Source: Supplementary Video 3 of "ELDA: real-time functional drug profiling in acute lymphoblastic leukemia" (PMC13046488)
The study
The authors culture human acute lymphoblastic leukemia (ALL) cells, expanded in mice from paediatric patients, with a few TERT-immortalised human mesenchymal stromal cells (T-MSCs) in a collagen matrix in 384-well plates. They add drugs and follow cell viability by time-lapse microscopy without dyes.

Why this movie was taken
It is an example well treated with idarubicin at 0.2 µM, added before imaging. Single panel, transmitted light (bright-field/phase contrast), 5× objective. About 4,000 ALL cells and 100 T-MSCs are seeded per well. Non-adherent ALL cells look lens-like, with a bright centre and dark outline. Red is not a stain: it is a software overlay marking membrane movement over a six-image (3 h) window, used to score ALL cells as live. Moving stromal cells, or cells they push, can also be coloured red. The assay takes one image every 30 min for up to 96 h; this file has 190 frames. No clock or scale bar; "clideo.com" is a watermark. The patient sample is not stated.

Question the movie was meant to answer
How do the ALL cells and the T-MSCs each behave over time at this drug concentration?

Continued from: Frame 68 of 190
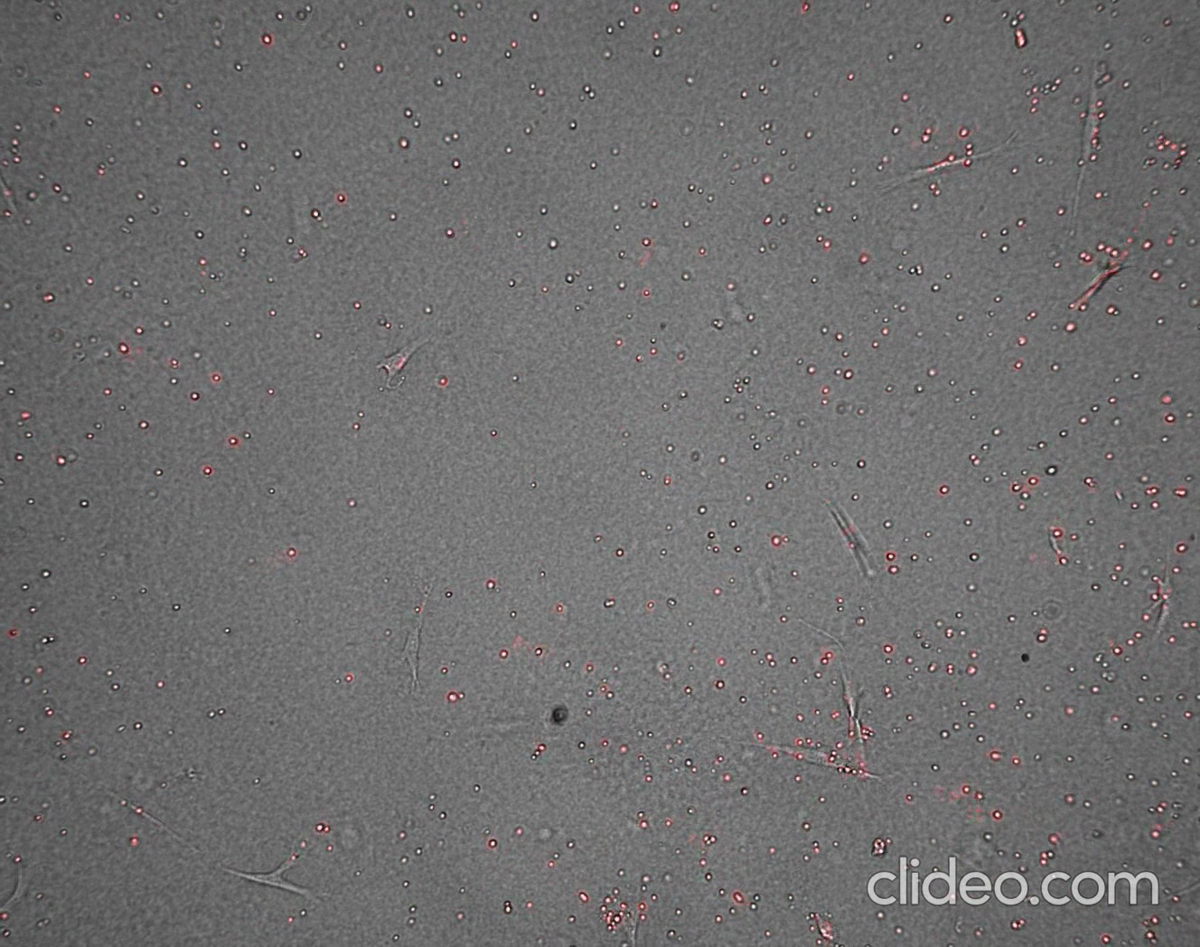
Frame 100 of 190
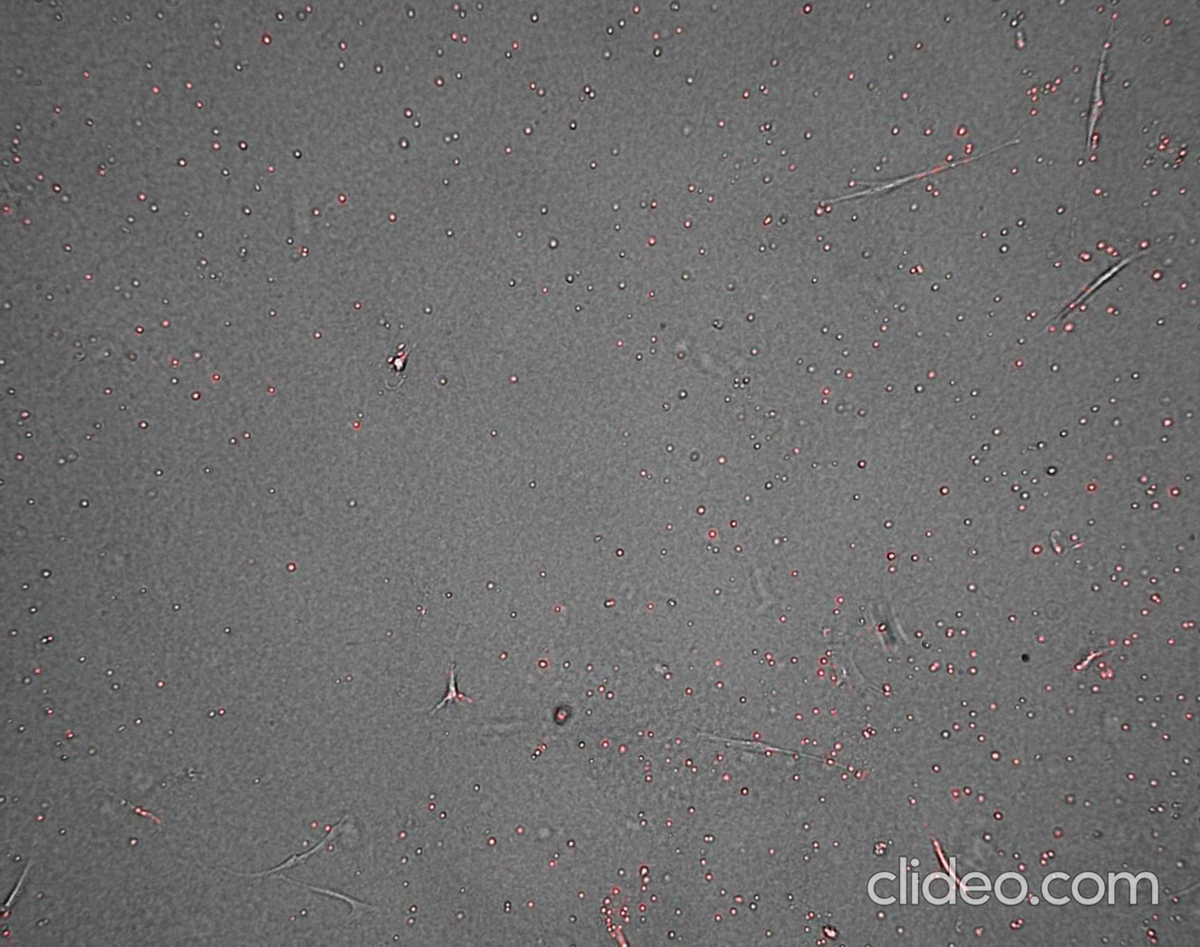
By 49.5 h the lymphoblast population has lost only a little more activity, and most T-MSCs still migrate. Several isolated lymphoblasts toward the upper left have lost or weakened their overlay without leaving their place in the collagen, consistent with late, asynchronous death. The decline is modest, however, and a few previously unmarked bodies now carry overlay. So do a dark, inert particle and a rod-like piece of process that the lower-left T-MSC left behind, so slight passive movement or stromal debris accounts for some marks.

The T-MSCs have separated: the upright member of the stromal pair has left its partner and spread thinly, the central cell has moved down, and the upper-right cells are long spindles. The branched T-MSC at lower left stretched in two directions until its arms came apart at about 42 h. It did not round up first, so this was not ordinary division; either two overlapping cells parted or one cell tore.

One T-MSC in the left half contracted within half an hour at 40.5 h into a compact, bright body, then put out bright blebs, and has not re-spread 9 h later. That is far too long for ordinary mitotic rounding and suggests dying, from drug injury or another cause. The T-MSC that collapsed earlier near the upper edge has faded to a dim remnant, so selectivity does not extend to every stromal cell.

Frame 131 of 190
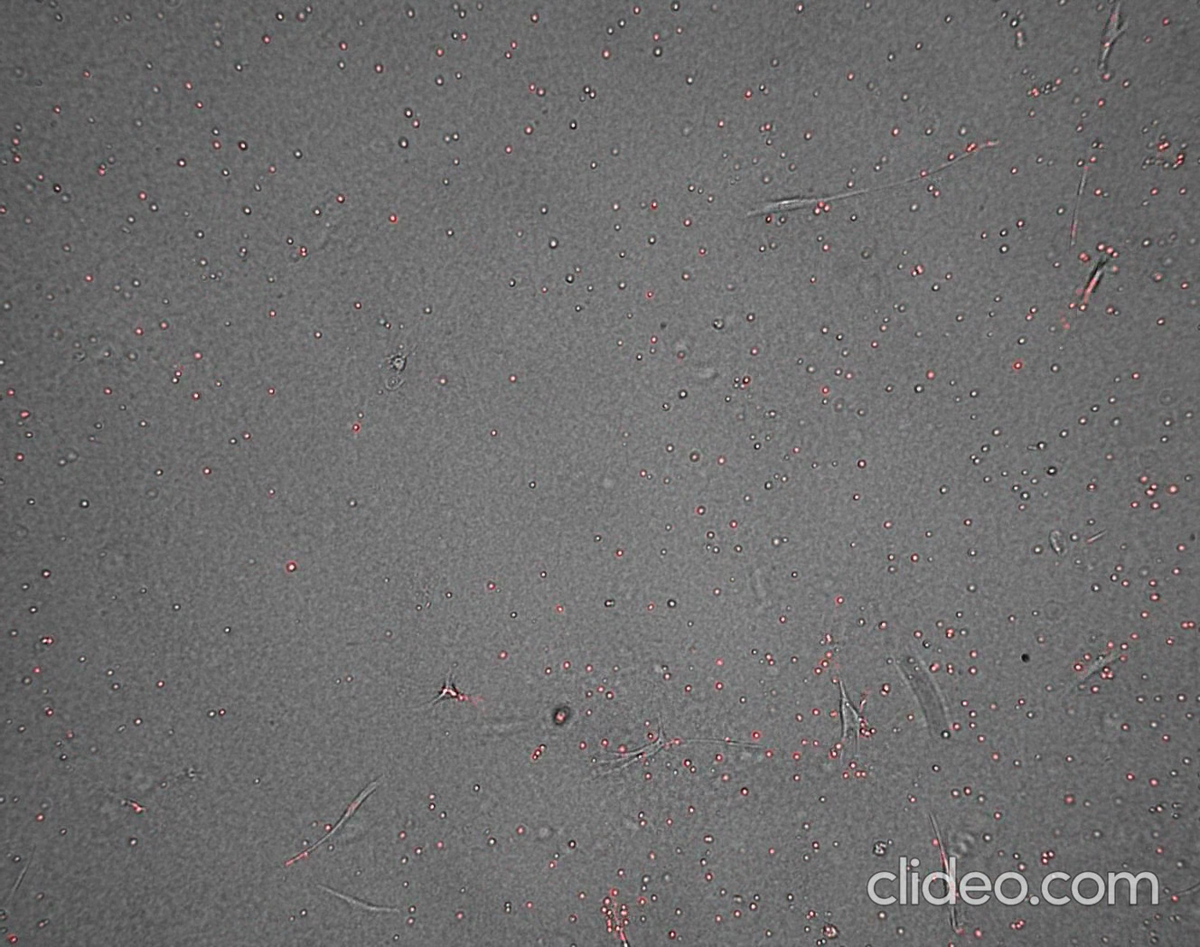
By 65 h the lymphoblast population shows no recovery, while most T-MSCs remain mobile, although not all have escaped harm. Several more isolated lymphoblasts have lost their overlay in place, and there are no expanding colonies. Many remaining marks lie beside active stroma, so some probably report pushing rather than survival.

The compact T-MSC in the left half is now a dim, ragged, unmarked remnant with material around it. It lost its brightness abruptly, within half an hour at about 53.5 h and 13 h after contracting, as expected if its membrane finally ruptured. It neither divided nor re-spread, so death is the likely reading, though drug toxicity cannot be separated from other causes.

Elsewhere, the long upper-right T-MSC has advanced its body while trailing a thin process. Of the former pair, one cell has crawled left behind the broad stroma-lymphoblast zone, and the other has just contracted from a spindle into a triangle. The broad, faint body beside it is the original central T-MSC, which has travelled several lymphoblast diameters since 49.5 h; its width probably reflects a cell outside the focal plane, so senescent flattening is not supported. Compaction alone does not mean death: a T-MSC on the right side contracted at about 59 h and had re-spread by 62 h, and a small spiky cell left of centre keeps reworking its processes.

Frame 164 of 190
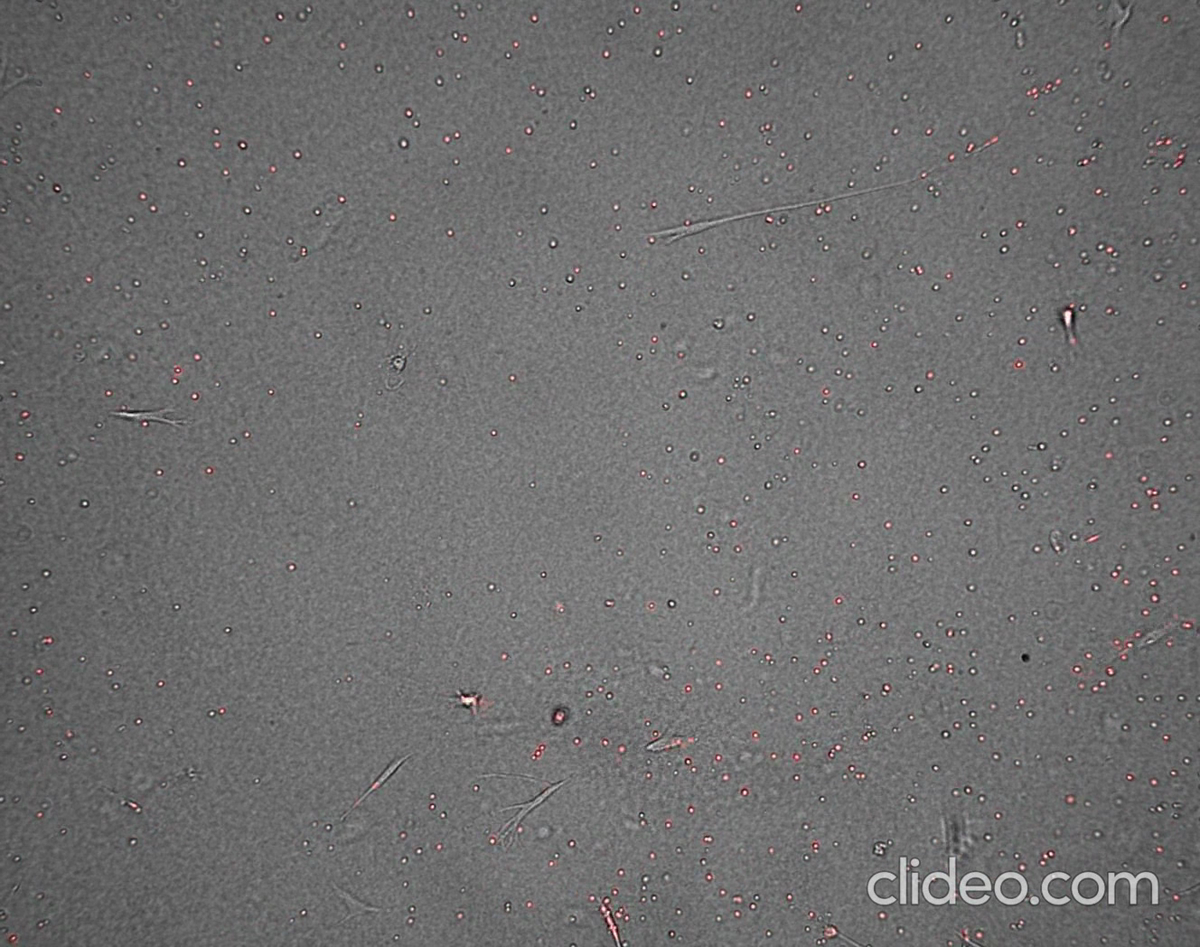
By 81.5 h the lymphoblasts remain suppressed, mostly fixed in the collagen without regrowth, while T-MSCs still crawl through them. Some more isolated lymphoblasts have weakened or lost the motion overlay, leaving it on about a third, but the change is modest, and marks around active stroma still cannot be read as survival.

The long upper-right T-MSC has advanced its front well toward the centre while its tail still reaches the same lymphoblasts, so protrusion probably outpaces rear release. The two members of the original stromal pair met again below the centre, stayed in contact for several hours, and have just parted. Another T-MSC has crawled into the left half from outside the field. The broad, faint central T-MSC has moved on toward the lower edge, so it too is still migrating.

Two T-MSCs are now compact and very bright, but both still act like living, contracted cells. The right-hand one, which drew in from a spindle at about 67 h, has put out a process within the last 2 h. The left-of-centre one has kept extending and withdrawing short, spiky processes since well before this interval ended. The earlier ragged remnant in the left half has done nothing comparable, which supports its death.

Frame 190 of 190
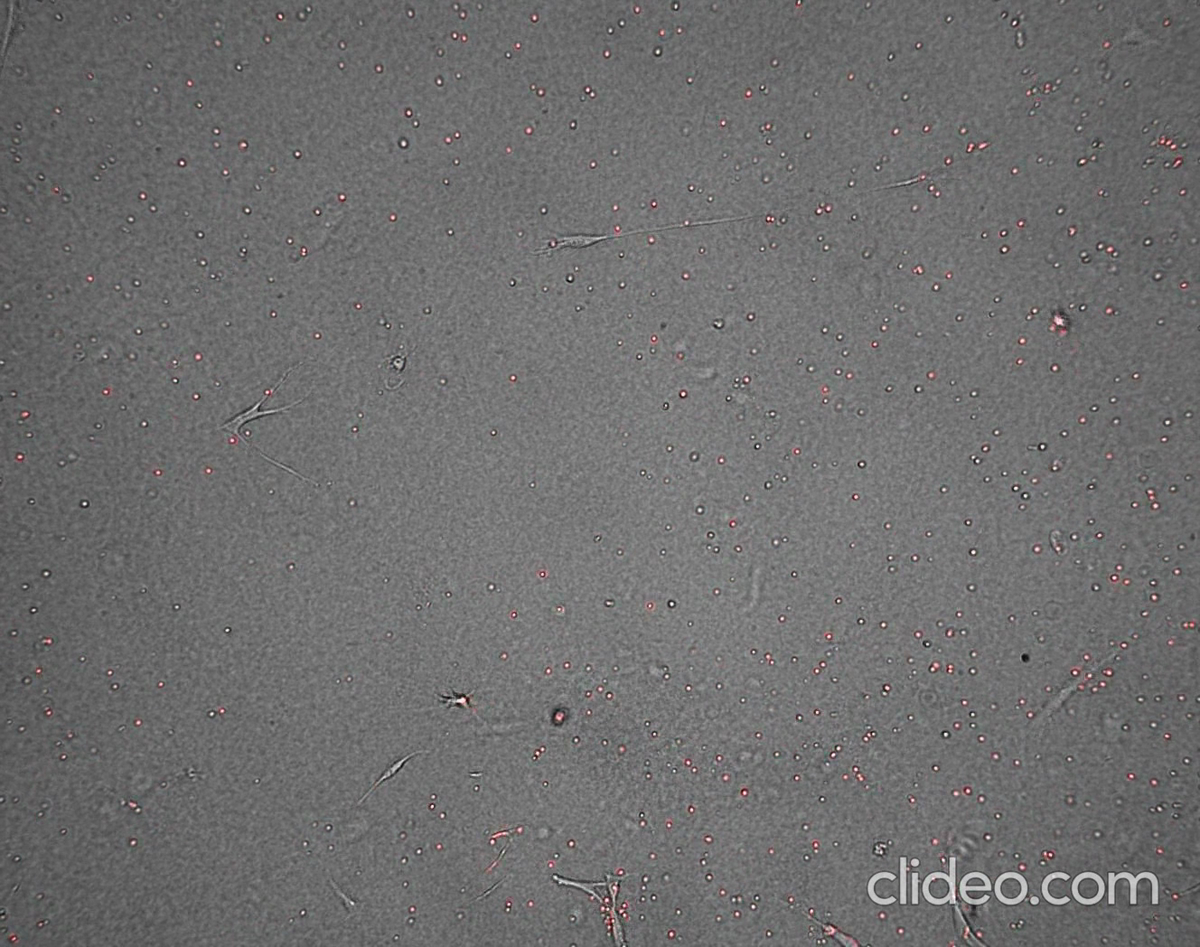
By 94.5 h most T-MSCs are still migrating, while the lymphoblasts remain largely fixed in the collagen without regrowth. The long upper T-MSC has carried its body farther left, and its overstretched tail snapped at about 89.5 h: the two ends recoiled, leaving a thin strand of stromal process beside the lymphoblasts it had still reached. Forward pull therefore exceeded rear release. The mid-left T-MSC has moved inward and grown long branches. Both cells below the centre have left their places; one shed a piece of process on the way and now touches a lymphoblast-bearing T-MSC near the lower edge.

The compact right-hand T-MSC first lengthened and travelled, then from about 91 h drew back and rounded into a dark-edged body that is still changing shape. It has contracted and re-spread before, so death cannot be assumed. The left-of-centre one still extends new spiky processes, so it is contracted but alive, neither in mitosis nor a remnant.

Scattered lymphoblasts, under a third of all bodies and some away from visible stroma, still carry the overlay, so residual survival remains possible alongside passive movement; almost none travel. Overall, idarubicin suppresses the leukaemia strongly and largely spares stromal motility, but neither complete lymphoblast killing nor complete stromal protection is shown.

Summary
The culture is a reduced marrow niche: round lymphoblasts and crawling T-MSCs share collagen under idarubicin, which is known to trap topoisomerase II on broken DNA. From 0 to 2 h the lymphoblasts crawled individually and stayed refractile, while T-MSCs contracted, re-spread and rearranged attached lymphoblasts. Locomotion failed first: bodies relocating by more than half a cell width in 3 h fell from over a third to about 13% by 9.5 h. The motion overlay followed more slowly, from about 80% of bodies to half at 19 h, 41% at 33.5 h and under a third at the end. The bodies shrank and stayed in place in nearly constant number, with no regrowth. The kymograph shows one restless lymphoblast shrinking at about 7–9.5 h and losing its mark between about 12 and 14.5 h. This delayed, asynchronous loss fits DNA damage driving apoptosis, though bright-field cannot prove the pathway.

T-MSCs became longer and travelled through the collagen, leaving still lymphoblasts behind; one overstretched tail snapped at about 89.5 h. The upper-right T-MSC's strong trace fades after roughly 45–50 h as its body leaves the sampled line. At least three T-MSCs, of roughly a dozen in view, collapsed without recovering: one by 18.5 h, one at 28.5 h, and one at 40.5 h that became a dim remnant at 53.5 h. Two others were compact late but kept changing shape.

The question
The movie answers this partly, and clearly for the main contrast. Lymphoblasts crawl early (frames 1–5), have mostly stopped travelling by frame 20, are unmarked in about half by frame 39, and are fixed without colonies in frames 131–190. Most T-MSCs keep spreading and migrating, as frames 39, 131 and 190 show, so 0.2 µM idarubicin hits the leukaemia much harder than stromal motility. In the paper's example of surviving ALL cells, by contrast, about half of bodies are still marked and a fifth still relocate near the end. That well's conditions are not given, so it is not a matched control.

The fraction killed stays uncertain, because stillness is not proof of death and late overlay also marks an inert particle and pieces of stromal process. The authors report no cytotoxicity of idarubicin to T-MSCs at doses lethal to ALL cells. Individual stromal cells in this field do collapse, but without a matched untreated well this cannot be assigned to the drug, nor a dose response judged.

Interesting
1. Motion overlay can return without travel. The kymograph's lymphoblast, unmarked by about 14.5 h, regained its mark from about 70 h while only rocking in place. Passive jitter or detection noise is likelier than revival (moderate confidence). Killed-cell wells, caspase reporters and regrowth after washout would test this.

2. Many T-MSCs changed from lymphoblast-bearing, often stellate cells to long migrants that left lymphoblasts behind, though one near the lower edge kept them to the end. Lymphoblast death may weaken adhesion or chemokine retention, but adaptation to collagen or a drug effect could do the same (low confidence). T-MSC-only wells with and without drug, and integrin or CXCR4 blockade in co-culture, would separate these.

3. A minority of T-MSCs collapsed at scattered times from about 18 h while others kept crawling. Cells in a vulnerable cell-cycle phase may be more sensitive to idarubicin (collapse: fairly confident; cause: low confidence). FUCCI-labelled T-MSCs with γH2AX and caspase readouts, compared with vehicle wells, would test it.

